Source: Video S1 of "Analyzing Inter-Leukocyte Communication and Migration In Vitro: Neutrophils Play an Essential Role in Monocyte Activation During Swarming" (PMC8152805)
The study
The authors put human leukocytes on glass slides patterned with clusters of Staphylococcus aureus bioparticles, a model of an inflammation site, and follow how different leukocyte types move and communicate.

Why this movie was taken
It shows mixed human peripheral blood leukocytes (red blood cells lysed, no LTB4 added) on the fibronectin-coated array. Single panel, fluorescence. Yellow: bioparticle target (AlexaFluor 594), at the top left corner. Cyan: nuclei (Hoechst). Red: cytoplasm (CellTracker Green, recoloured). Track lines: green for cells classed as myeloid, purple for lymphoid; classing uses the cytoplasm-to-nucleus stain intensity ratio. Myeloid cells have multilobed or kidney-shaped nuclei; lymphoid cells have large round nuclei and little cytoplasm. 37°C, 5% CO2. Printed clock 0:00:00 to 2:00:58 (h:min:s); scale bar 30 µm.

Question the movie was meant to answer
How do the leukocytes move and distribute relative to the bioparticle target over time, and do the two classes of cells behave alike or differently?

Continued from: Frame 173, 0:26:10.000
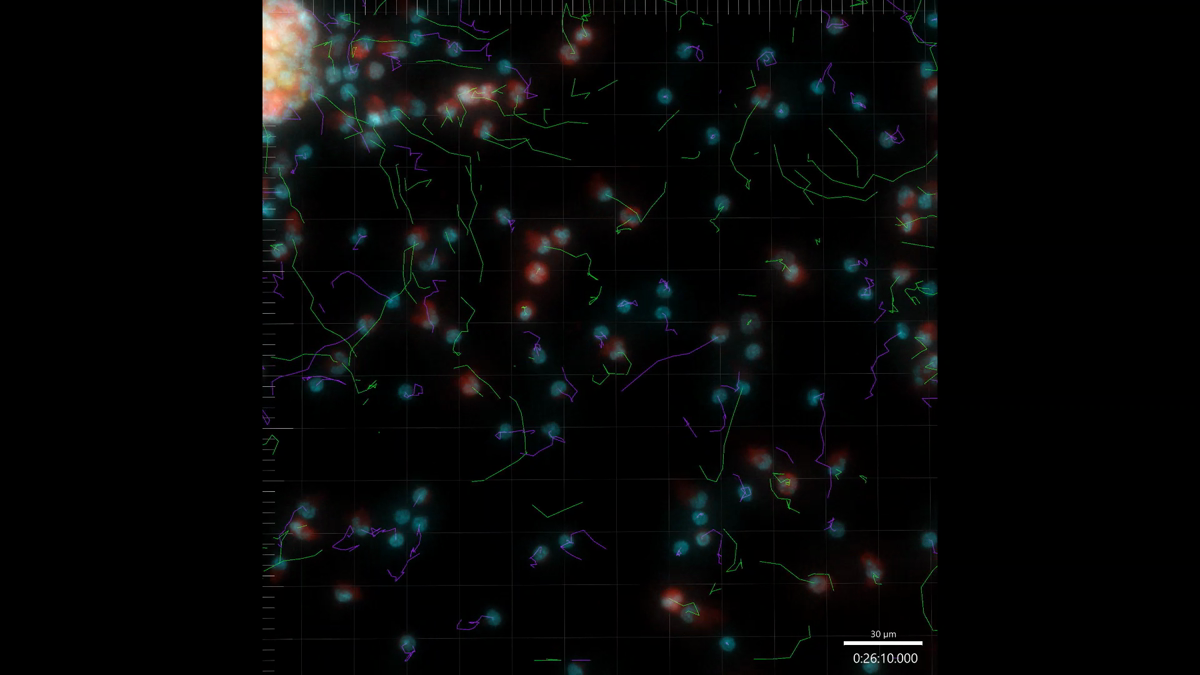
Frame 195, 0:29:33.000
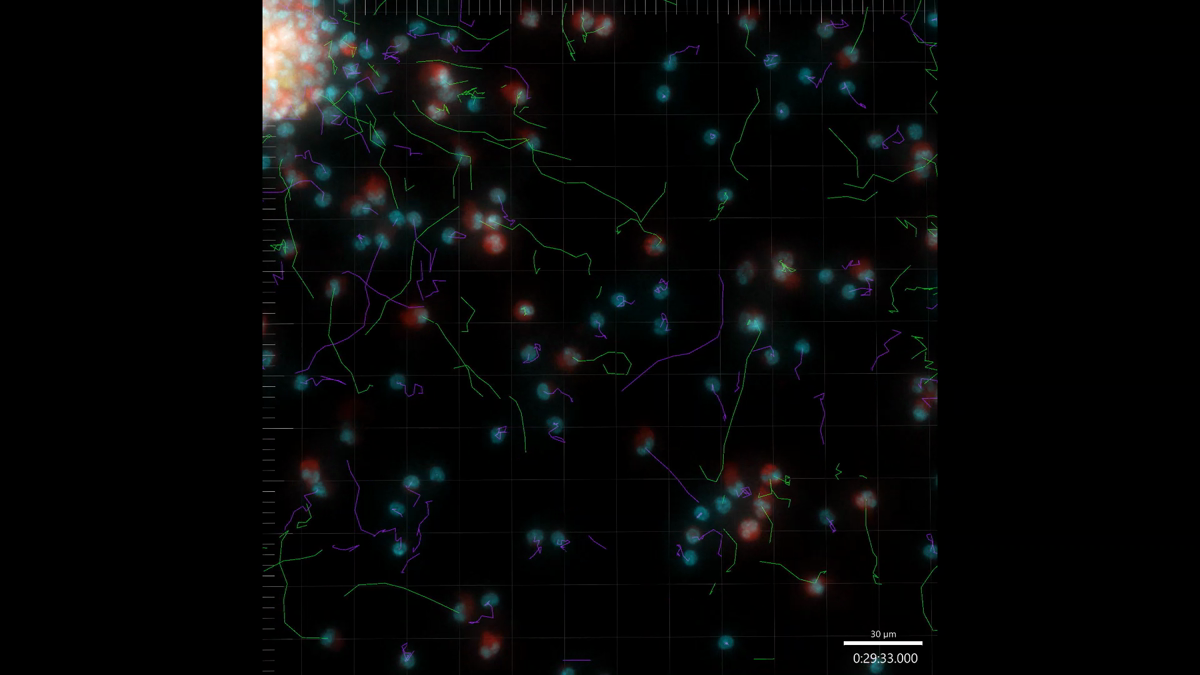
The swarm is drawing in its second wave and recruiting cells that had been unresponsive. Most of the myeloid stream just outside the target has closed onto its edge, and Hoechst nuclei and CellTracker cytoplasm now cover much of the bioparticles, though sharper focus adds to that gain. Farther out, two myeloid cells crawl steadily targetward by about 25 and 33 µm, one with its cytoplasm leading. Beyond 190 µm the outward movement of the past quarter-hour has stopped, with perhaps a slight inward turn, so the edge of the response is still moving outward.

One of the two fixed round myeloid cells now shifts about 20 µm targetward with its neighbours; the other stays put. This suggests its earlier stillness was lack of activation or strong adhesion, and probably an LTB4-like signal has reached it.

Local attraction still competes: a distant myeloid cell travels some 40 µm, barely nearer the target, to join others in a clump.

Two cells tracked as lymphoid cover roughly 30 µm targetward, but both show CellTracker-rich cytoplasm, so they are probably misclassed myeloid cells. Most round, cytoplasm-poor cells still barely move.

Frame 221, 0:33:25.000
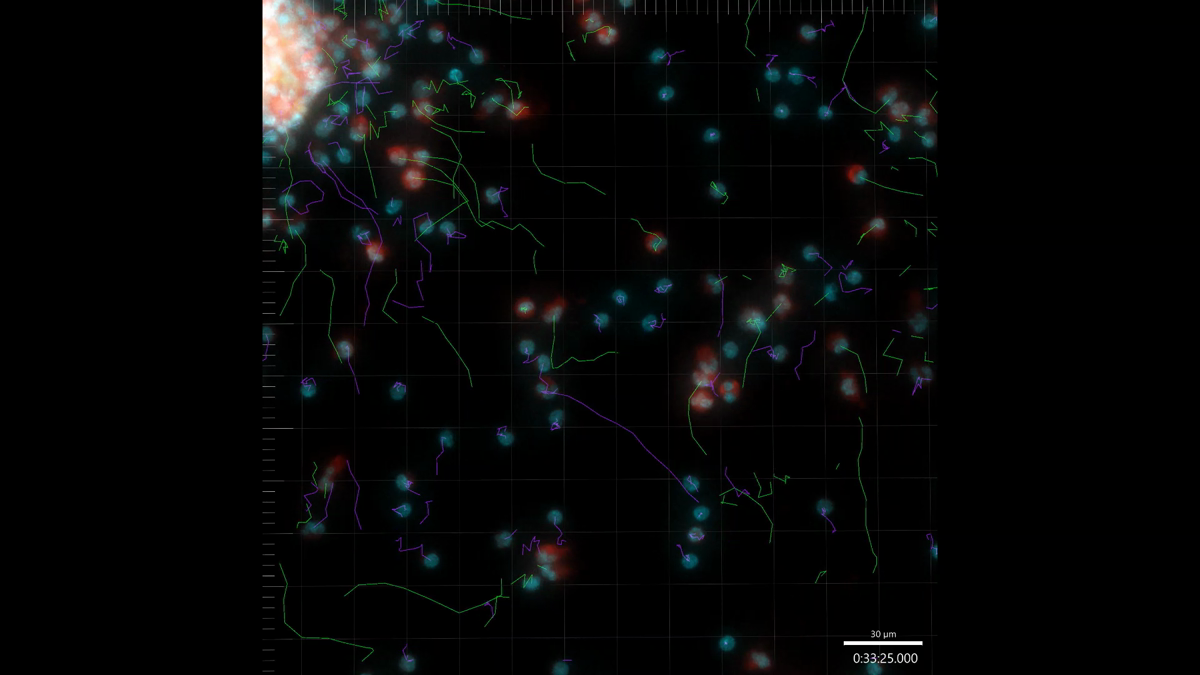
The swarm's reach has widened: myeloid cells now migrate targetward as groups, even from far across the field. A mid-field trio crawls about 35 µm together at roughly 9 µm/min, CellTracker-stained cytoplasm leading. A looser group, starting some 240 µm out, tightens and advances over 40 µm. Relayed LTB4 probably now reaches this distance, while adhesion or local signals keep members together; the movie shows neither directly.

The lymphoid cells beside that far group stay behind, nuclei almost unmoved. Because both classes share the same surface and fluid there, this contrast argues strongly against flow. Two single cells cover about 30 and 40 µm targetward on lymphoid tracks, but their broad cytoplasm again suggests misclassification.

Guidance remains incomplete. One round myeloid cell stays fixed, another group travels sideways, and the myeloid cells just outside the target mostly linger. One approaches by about 23 µm, then stalls short of the edge, perhaps from crowding or a locally flattened gradient. Myeloid cytoplasm still covers the bioparticles densely.

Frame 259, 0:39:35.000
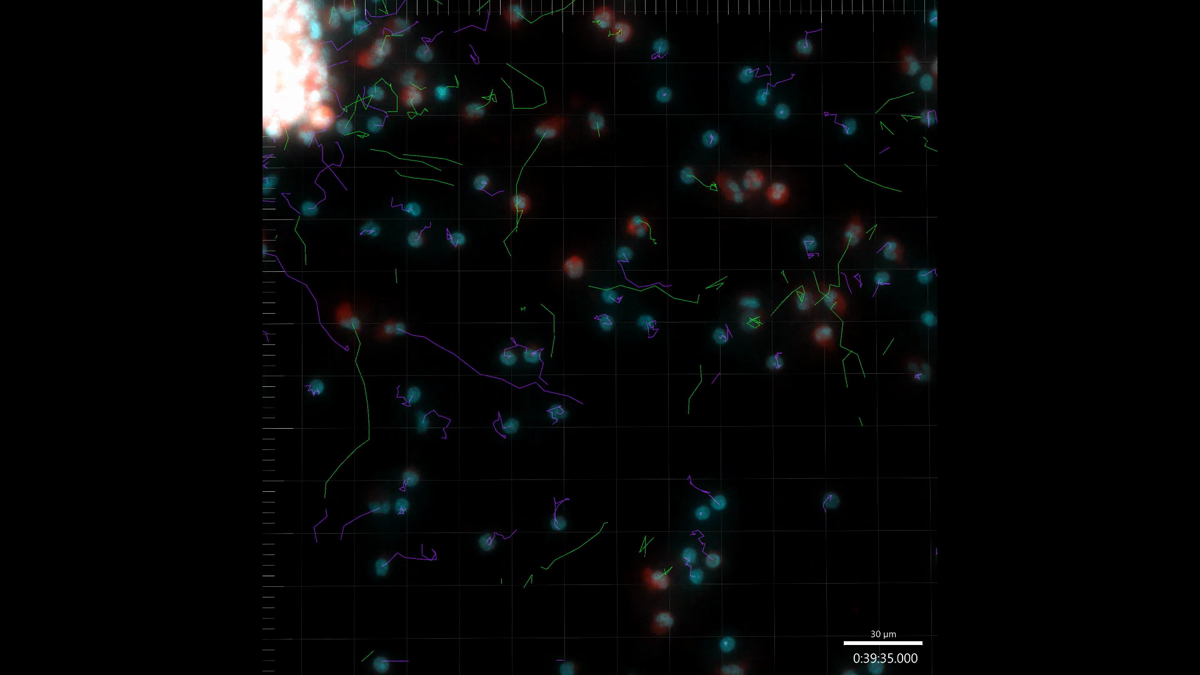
The swarm has taken in its mid-field trio. The three myeloid cells cross the last 30–40 µm together at roughly 10–12 µm/min, and by about 36:45 they merge with the target's border. The target now carries dense, saturated Hoechst and CellTracker signal with a sharper, more compact edge, so cells are probably stacking on the bioparticles, although saturation hides individual cells and any phagocytosis.

Recruitment continues from farther out. Two single cells each close some 50–60 µm at about 10 µm/min, cytoplasm leading; one carries a lymphoid track but is probably misclassed. The last fixed round myeloid cell finally moves off with a neighbour, then both stall short of the target or turn sideways.

The far group gains about 25 µm, then veers mostly sideways, though one apparent member continues targetward; my inference that relay reaches that distance is therefore less secure. Another group moves over 30 µm away, probably following local cues. Cytoplasm-poor lymphoid cells stay nearly in place as myeloid cells pass, which again argues against flow.

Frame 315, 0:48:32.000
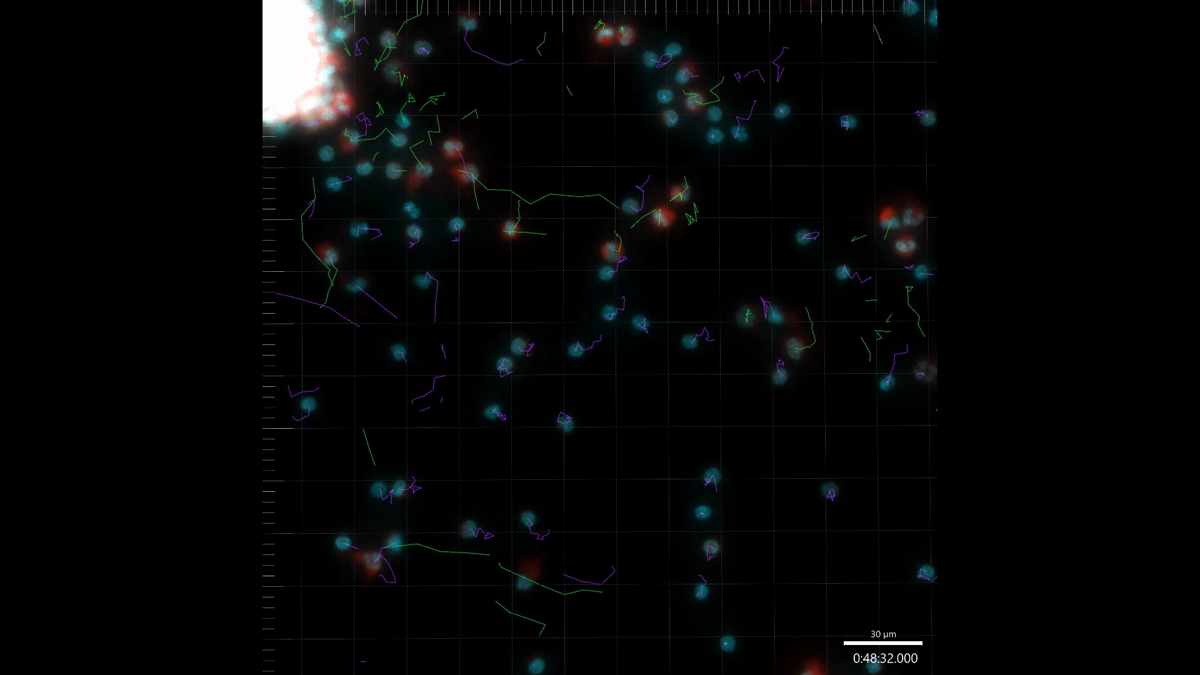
The swarm is still being fed, but myeloid groups are splitting into migrants and stragglers. From the mid-field trio, one myeloid cell breaks away and gets about 70 µm nearer the target, nearly straight, at roughly 13 µm/min. The other two advance some 40 µm, then stall together for about five minutes, as if adhesion or their own signals now outweigh the distant cue. Another stream of myeloid cells crawls in from below; one apparently reaches the target's lower edge.

Signal over the bioparticles saturates further and distinct CellTracker-rich cells line its side, so myeloid cells are probably piling up and widening the cluster.

A far myeloid cell travels about 110 µm, mostly sideways yet some 50 µm nearer, leaving its lymphoid neighbours almost in place. Another far group clumps tightly, then shifts about 35 µm without approaching.

Lymphoid stillness is not absolute. Three quarters of the round, cytoplasm-poor cells end slightly nearer the target, by about 3 µm in the median and nearly 10 µm among those below it, and some gather around passing myeloid cells. Jostling, transient adhesion or weak drift toward that side could do this; weak attraction is possible but not shown.

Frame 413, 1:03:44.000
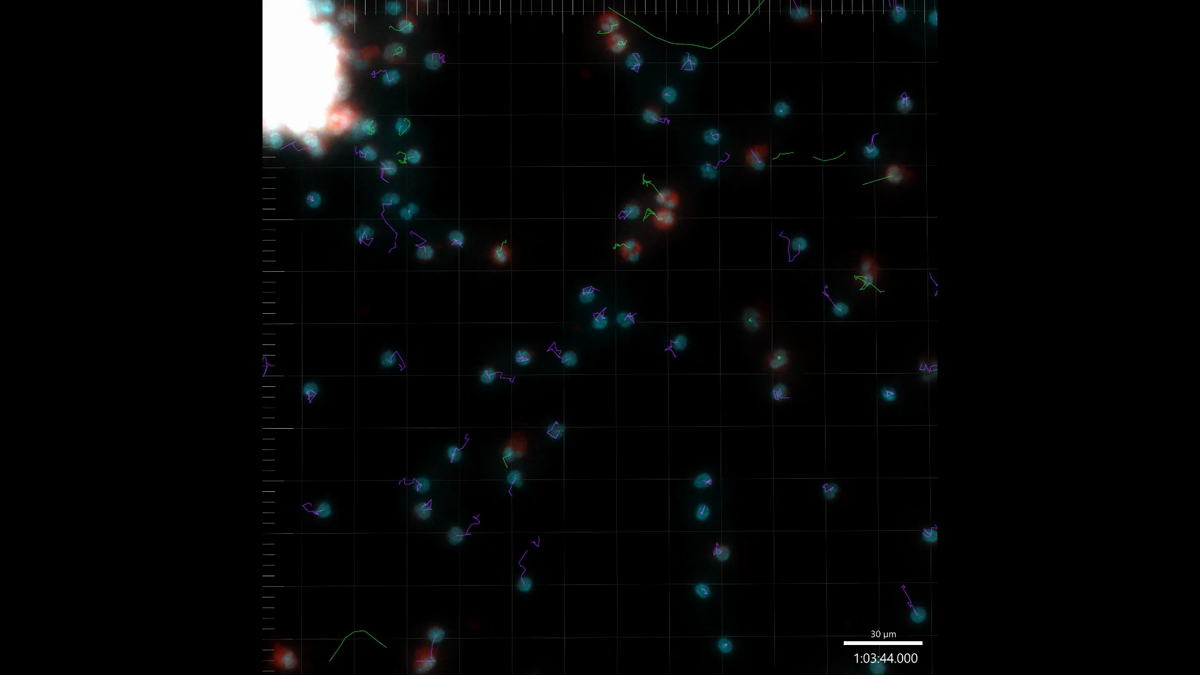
The swarm has consumed its nearby recruits and its influx is now slowing. By about 0:56, CellTracker-rich myeloid cells in the approach zone, including the cell crawling in from below, close onto the target and merge. Its saturated core then rounds and spreads roughly 7–10 µm, probably as cells pile up, though accumulated brightness exaggerates growth. Cells left 10–50 µm outside are mostly round and cytoplasm-poor. Several carry myeloid tracks, perhaps through glow from the cluster, so some "lingering myeloid cells" I described beside the target were probably lymphoid.

Farther out, responses remain split. One myeloid cell enters over 220 µm from the target's edge and gets about 90 µm nearer, at up to 14 µm/min before slowing, so a cue may still reach that far. A round, cytoplasm-poor cell follows one cell diameter behind it for seven minutes and some 75 µm, matching its turns. That spacing suggests it is towed, stuck to the neutrophil's rear, so a lymphoid cell can travel targetward without sensing the target.

Three other myeloid cells about 125 µm out stay clumped for all 15 minutes, and a lone one nearer barely shifts. Local adhesion, desensitised attractant receptors or a weakening relay could hold them. A row of untouched lymphoid cells hardly moves, which again argues against flow.

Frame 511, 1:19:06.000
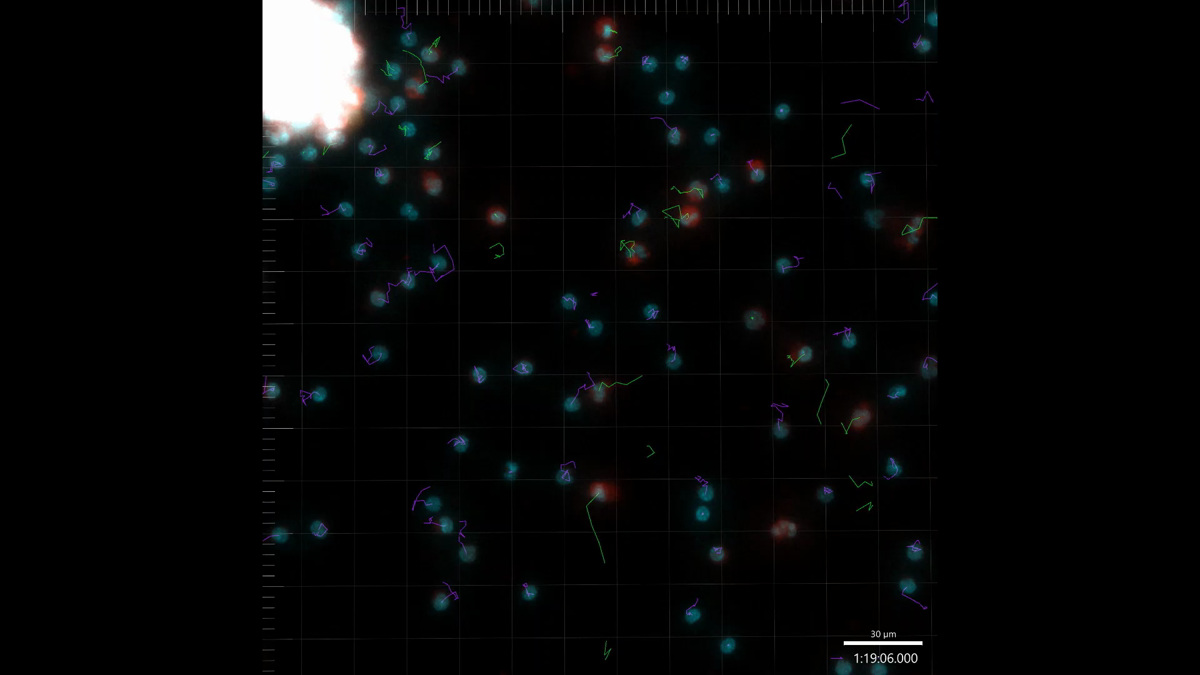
The swarm core is mostly consolidating now, with few new cells joining. Its saturated Hoechst and CellTracker signal engulfs the myeloid cells at its margin and spreads about 7 µm, probably by piling up, though brightness exaggerates this. Round, cytoplasm-poor cells now sit just below its edge, possibly nudged outward. One CellTracker-rich cell apparently drifts some 20 µm away, so nearness alone no longer ensures capture; crowding or receptor desensitisation could explain that.

Long-range recruitment persists but weakly. A myeloid cell from far below ends roughly 100 µm nearer, starting near 20 µm/min, then slowing; another follows, about 50 µm nearer. Two others turn and leave view. One of these moves in contact with a round, cytoplasm-poor cell, which shifts about 25 µm with it, then stops once the myeloid cell turns away, so contact rather than guidance probably moved it. The stalled lone myeloid cell is joined by a wanderer, and soon one of the pair lies some 40 µm from the target, suggesting contact or a local signal restored motility.

The clumped trio stays put, two members even shifting slightly away. The lymphoid row moves 10 µm or less, reinforcing the class difference.

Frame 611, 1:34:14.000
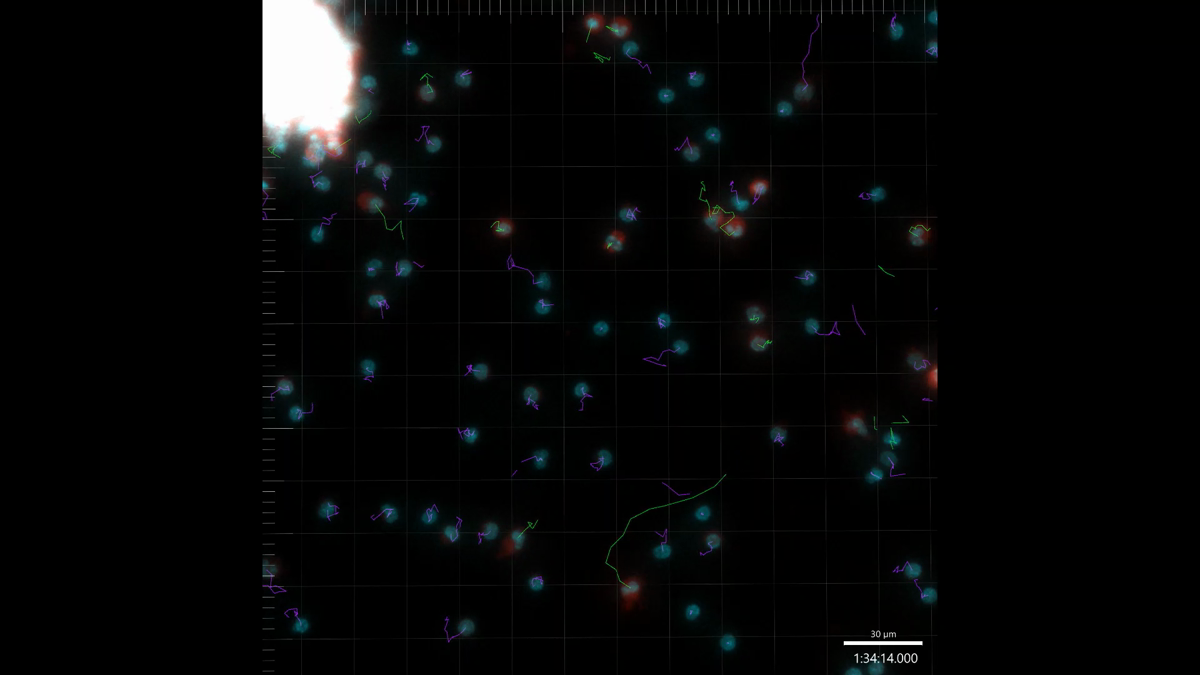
The swarm is still taking in myeloid cells, one or a few at a time. At least one that had lingered beside the target works around to its lower edge over some ten minutes. CellTracker-ringed cells with lobed nuclei now pack there, probably held by adhesion or phagocytosis. The core's side margin recedes slightly, so the earlier spread probably owed something to glare or loose packing.

Long-range guidance persists but fails often. One mid-field myeloid cell apparently ends about 110 µm nearer, at up to nearly 20 µm/min, then slows near the cluster with cytoplasm leading. Another, equally motile, loops about 140 µm and finishes farther away. A third enters far below, crosses sideways and turns back. Motility thus outlasts directional bias; a patchy or fading gradient, or receptor desensitisation, could explain this. Clumped myeloid groups and the lone cell still linger.

Most lymphoid cells make short shifts, but one round, cytoplasm-poor cell wanders nearly 40 µm away, so they can migrate without homing.

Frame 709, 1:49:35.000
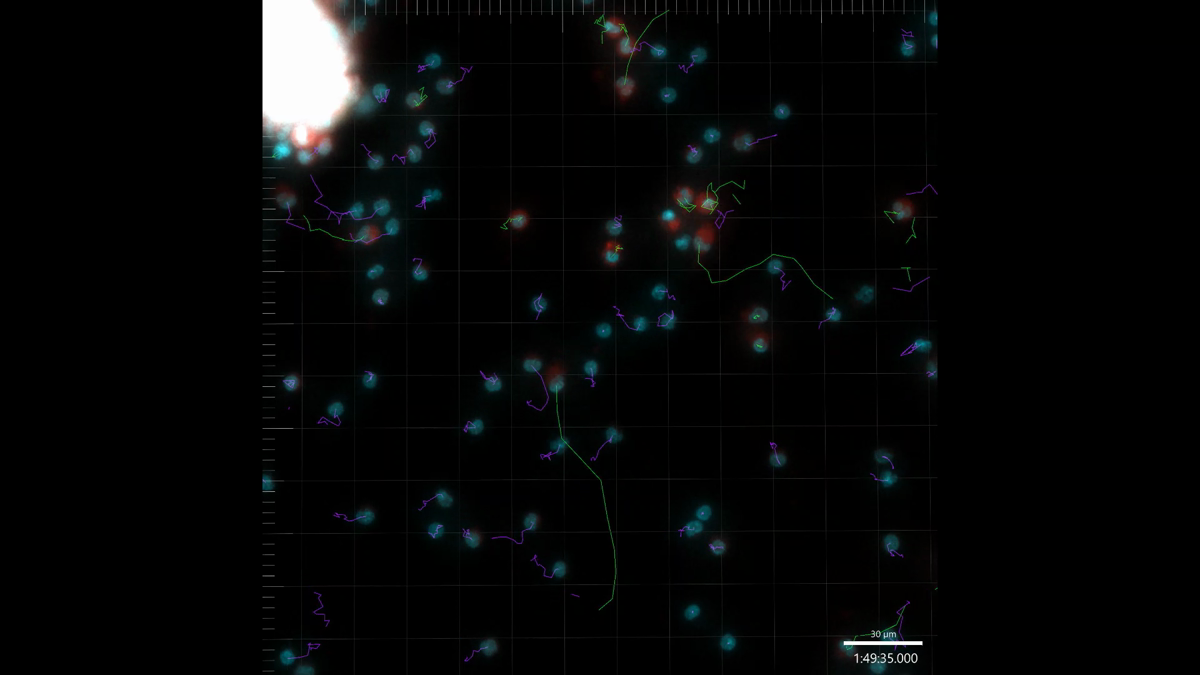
The swarm now both loses and gains cells. By about 1:37 the myeloid cell lingering nearby joins the lower edge. A myeloid cell, perhaps another one, then crawls out at roughly 8 µm/min and turns sideways, ending some 35 µm off. Edge contact therefore does not always mean lasting adhesion, as I suggested earlier. Receptor desensitisation or a weakened gradient could release it. Round, cytoplasm-poor lymphoid cells shift just ahead of it, probably nudged, and the core hardly changes.

Long-range attraction persists. A myeloid cell far below first wanders away, then turns and crawls about 85 µm nearer at 14–18 µm/min, so some cue probably still reaches there. Another apparently climbs to within about 20 µm of the edge. A third crosses roughly 100 µm targetward from the far side but ends in the mid-field myeloid clump, where local signals or adhesion may outcompete the target.

Other myeloid pairs stay put, and most lymphoid cells away from these paths make only short shifts.

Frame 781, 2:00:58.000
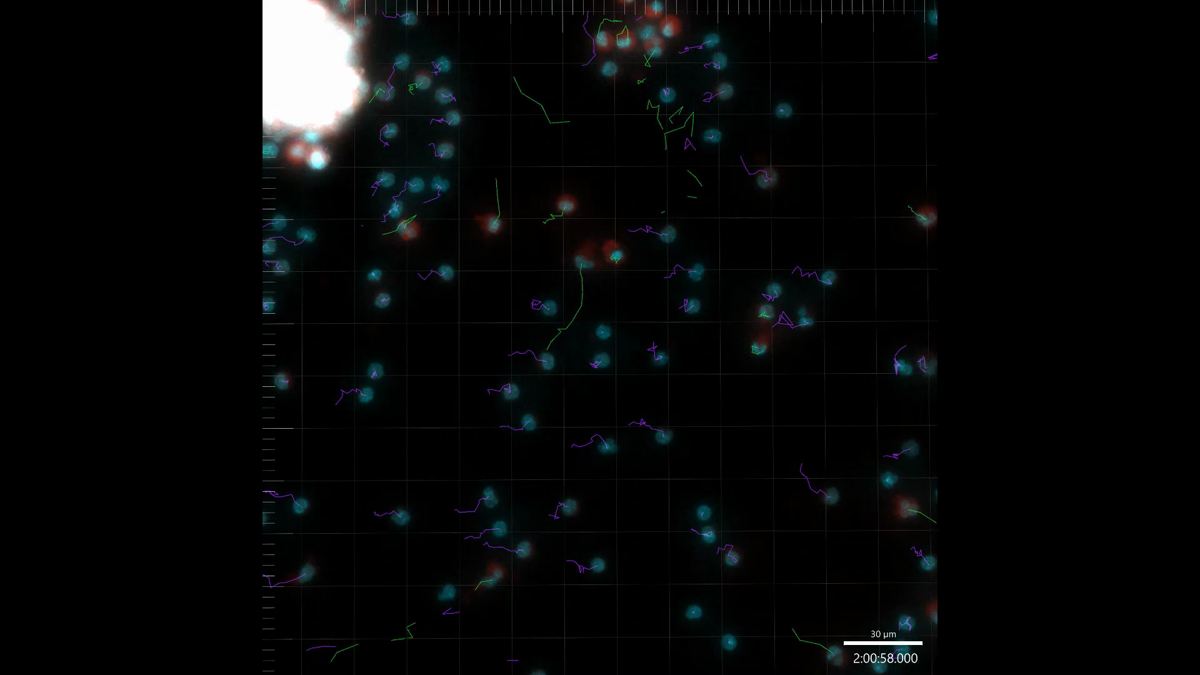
The swarm ends with its myeloid cells still motile but mostly caught by competing cues. The mid-field clump migrates as a unit at roughly 7 µm/min and merges with another myeloid group. It travels about 70 µm but gets only some 25 µm nearer the target, so its cohesion, probably from adhesion or shared signals, does not anchor it.

One myeloid cell crawls about 50 µm targetward, then turns some 50 µm short and runs sideways at up to 16 µm/min. Another climbs from below to join a lone myeloid cell. Preserved speed with lost direction fits a patchy gradient or receptor desensitisation.

The core spreads only slightly. A compact, intensely Hoechst-stained nucleus at its lower edge could be a dying cell, or overlap.

Many lymphoid cells shift about 10–15 µm in a shared direction, roughly away from the target, so weak flow is more plausible than I allowed. Others stay fixed, and myeloid paths diverge from this drift. Over two hours, only myeloid cells clearly swarmed.

